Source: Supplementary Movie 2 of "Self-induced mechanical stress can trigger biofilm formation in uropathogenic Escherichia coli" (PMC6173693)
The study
The authors grow Escherichia coli and other bacteria in microfluidic chambers that let nutrients through but largely hold cells in, and study how densely packed colonies and their confining surroundings affect each other. Chambers are made 6 µm deep, 200 µm long and 50 to 200 µm wide. Each has a thin elastic PDMS roof, with a second channel running above it.

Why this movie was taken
It is part of the basic description of the device with a growing colony inside. It is a vertical cross-section from confocal microscopy, in one panel. Green is GFP-expressing E. coli in the chamber; the GFP strain described in the paper is JM105 with GFP under the heat-shock sigma factor (rpoH) promoter, but the strain is not named for this movie. Blue is Alexa Fluor 647 dye above the roof. The black area between blue and green is the PDMS roof. The vertical scale bar is 20 µm. The printed clock runs from 00:00 to 02:00, probably hours:minutes (unit not labelled), over 4 frames.

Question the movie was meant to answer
What, if anything, changes over time in the colony and in the roof above it, and where?

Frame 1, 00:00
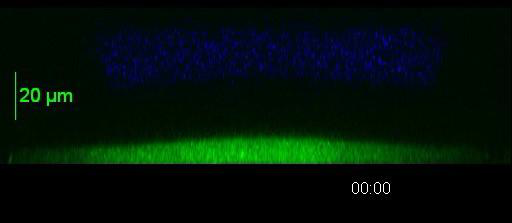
The E. coli colony is growing in a closed box, and because the chamber lets nutrients in but largely holds cells back, each round of elongation and division must find space by packing cells tighter, squeezing some out, or pushing the walls away. The softest wall is the thin PDMS roof, the unlabelled gap between the GFP-expressing cells and the Alexa 647 dye in the channel above. A growing cell takes up water and enlarges its wall under turgor, so crowded cells can press on their neighbours and, through them, on the roof. An elastic roof pushes back harder the further it bends, so its shape works as a pressure gauge. The movie asks whether growth bends it, and where.

The colony already fills the chamber from side to side and seems to be loading the roof at clock zero. GFP reaches roughly 10–11 µm at mid-chamber, against about 7 µm toward the sides and a moulded depth of 6 µm, though axial blur inflates these heights. The dye's lower edge arches by a similar 3–4 µm. The dye channel spans only about 70% of the colony's width, so the thin roof is probably held at that channel's edges, with thick, stiff PDMS over the flanks. GFP is brightest mid-chamber, probably from deeper or denser cells, although higher expression per cell or uneven optics could contribute. Single cells are not resolved, so growth itself must be judged from later frames.

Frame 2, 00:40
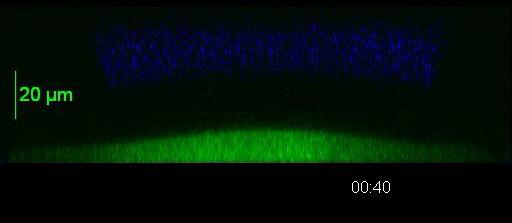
The colony is growing against its roof and lifting it. At mid-chamber the GFP layer thickens from about 10.5 to 13 µm, while near the side walls it stays around 7 µm. The lower edge of the dye rises by a similar 2 µm at the centre and about 1 µm near its ends, and the PDMS between keeps nearly the same thickness, about 25 µm. The membrane is therefore bending more than being squashed, as expected of an elastic sheet held where thin PDMS meets thick PDMS and pushed from below.

GFP dims by about 15% at mid-chamber as the layer deepens by a quarter, so its total through the depth there hardly changes. GFP still reaches the roof, which argues against a separate pocket of fluid lifting it. The constant total, however, could mean that cells grow and dilute a slowly made reporter, that cells sit further apart in extra fluid, or that bleaching offsets new GFP. Cell elongation and division, with turgor supplying the force, remain the likely source of the lift. If the clock reads hours and minutes, E. coli could double in 40 minutes in rich medium, yet the cross-section gains only about 15%; some cells probably compact, leave or grow more slowly, and this view cannot separate these.

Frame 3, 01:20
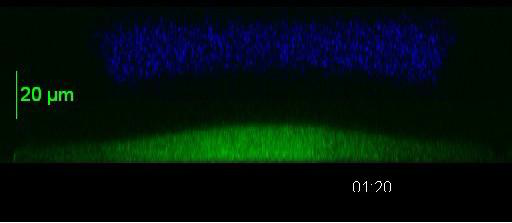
The colony keeps growing against a rising load and pushes its roof further up. At mid-chamber the GFP layer deepens by just over 1 µm, from about 13 to 14 µm, with gains of about the same size across most of the span beneath the dye channel and roughly half a micrometre beside the side walls. The lower edge of the dye again rises about 1 µm at the centre and the membrane keeps its thickness, so it is still bending. The dye's ends and top also shift up slightly, and the base of the GFP layer shifts by about half a micrometre, so the small flank gains may be focus drift.

Because an elastic roof resists more the further it bends, this extra lift implies higher pressure inside the colony, and the cells are evidently still growing under it. GFP runs without a gap up to the roof but dims a little further at mid-chamber, although the dye is brighter than before, so the dimming is not a shared fall in both signals. Dilution of the reporter by growth, looser packing or bleaching of GFP could each produce it. The lift is less than half the earlier one, perhaps because the roof resists more, cells escape or growth slows, but one small step is close to the measuring error and does not establish a trend.

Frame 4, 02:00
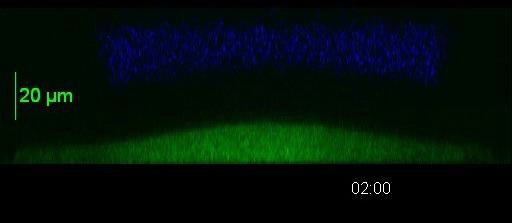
The colony is still growing and lifting its roof, with no plateau by the last frame. The GFP layer at mid-chamber deepens from about 14 to 15.5 µm, while beside the side walls it stays near 7 µm. The dye's lower edge rises about 2 µm at the centre and moves little at its ends, so the anchored PDMS keeps bending at nearly constant thickness. Over the whole movie the centre gains about 5 µm, nearly the moulded depth of the chamber.

Successive GFP gains of about 2.7, 1.1 and 1.4 µm put the largest lift first, but the latest step is no smaller than the one before, so steady slowing is not shown. The new lift is concentrated in the middle, as expected where a clamped sheet is most compliant. GFP in the dome is now about a fifth dimmer and more even, though still continuous. The dye fades by a similar fraction, so imaging may contribute, but GFP over one flank does not dim and even brightens. Uniform bleaching or lower illumination is therefore not the whole cause; dilution, lower expression, looser packing or movement of cells remains possible. Sustained growth best explains the rising central load, but the pressure itself is inferred from the bending.

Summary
The E. coli colony is confined under an elastic PDMS roof. As its cells take up water, elongate and divide, they probably push on one another and on the roof, which stores that load as bending. At 00:00 the GFP layer already spans the chamber and is about 10.5 µm thick at its centre. It reaches about 13 µm at 00:40, 14 µm at 01:20 and 15.5 µm at 02:00, while the outer flanks stay near 7 µm. The lower edge of the Alexa 647 dye rises with it, by about 5 µm in all, and the PDMS between them keeps nearly the same thickness, about 25 µm, so the roof bends rather than being squashed.

The dome lies beneath the dye channel, which is narrower than the colony. The thin roof is therefore probably held at that channel's edges, not only at the colony chamber's side walls. GFP dims by about a third at mid-chamber as the dome grows. Sustained growth best explains the lift, but division, pressure and packing were not directly seen.

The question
The colony thickens and its roof bows upward, both mainly at mid-chamber, while the outer flanks hardly change. The movie answers this clearly: comparing 00:00 with 02:00 shows the full change, and 00:40 and 01:20 show that it is progressive. The roof was probably already bowed at 00:00, so the start of loading was missed.

Why it happens is answered only partly. GFP reaches the roof without a gap, which argues against a separate fluid pocket, but its dimming leaves fluid between cells possible, and this movie has no cell-free or growth-arrested control. The paper's Supplementary Movie 3 helps: the domed contrast appears in a full chamber, beneath the upper channel, and not in the visible end of a sparsely filled neighbour under the same channel. The first lift is the largest, but the last is no smaller than the second, so four frames do not show steady slowing.

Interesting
First, the dome matches the span of the dye channel, so cells beneath thick and thin PDMS may share one colony but have different room to grow. I am confident of the match, which Supplementary Movie 3 repeats, but not of its effect on growth. Shifting or widening the upper channel while tracking cells would test it.

Second, the GFP cross-section gains only about a third in two hours (if the clock is hours:minutes), far less than freely growing E. coli would. Escape, compaction or slowed growth could explain this. Squeezing need not slow E. coli: cells flattened under a PDMS membrane kept a near-normal elongation rate (PMC4471898). In confined yeast, by contrast, growth-induced pressure raises the density of the cell contents (PMC11809470). The shortfall is likely but its cause is unknown; counting outflowing cells and measuring single-cell elongation would separate these.

Third, GFP does not brighten at mid-chamber as the roof bends. Through 01:20 its total through the depth there stays nearly constant while the layer thickens by about a third, as expected if growth dilutes it; by 02:00 the total falls too. If this is the rpoH reporter, load may not strongly induce it, or dilution may hide induction. The pattern also differs from the "butterfly" of rpoH-GFP in Supplementary Movie 4, where the lower planes are dimmer mid-chamber than toward the ends; here mid-chamber is brightest. A different strain, chamber or stage could explain that. Confidence is low, because bleaching could add to the dimming, though one flank did not dim. A constitutive second reporter, with roof pressure set through the upper channel, would test this.

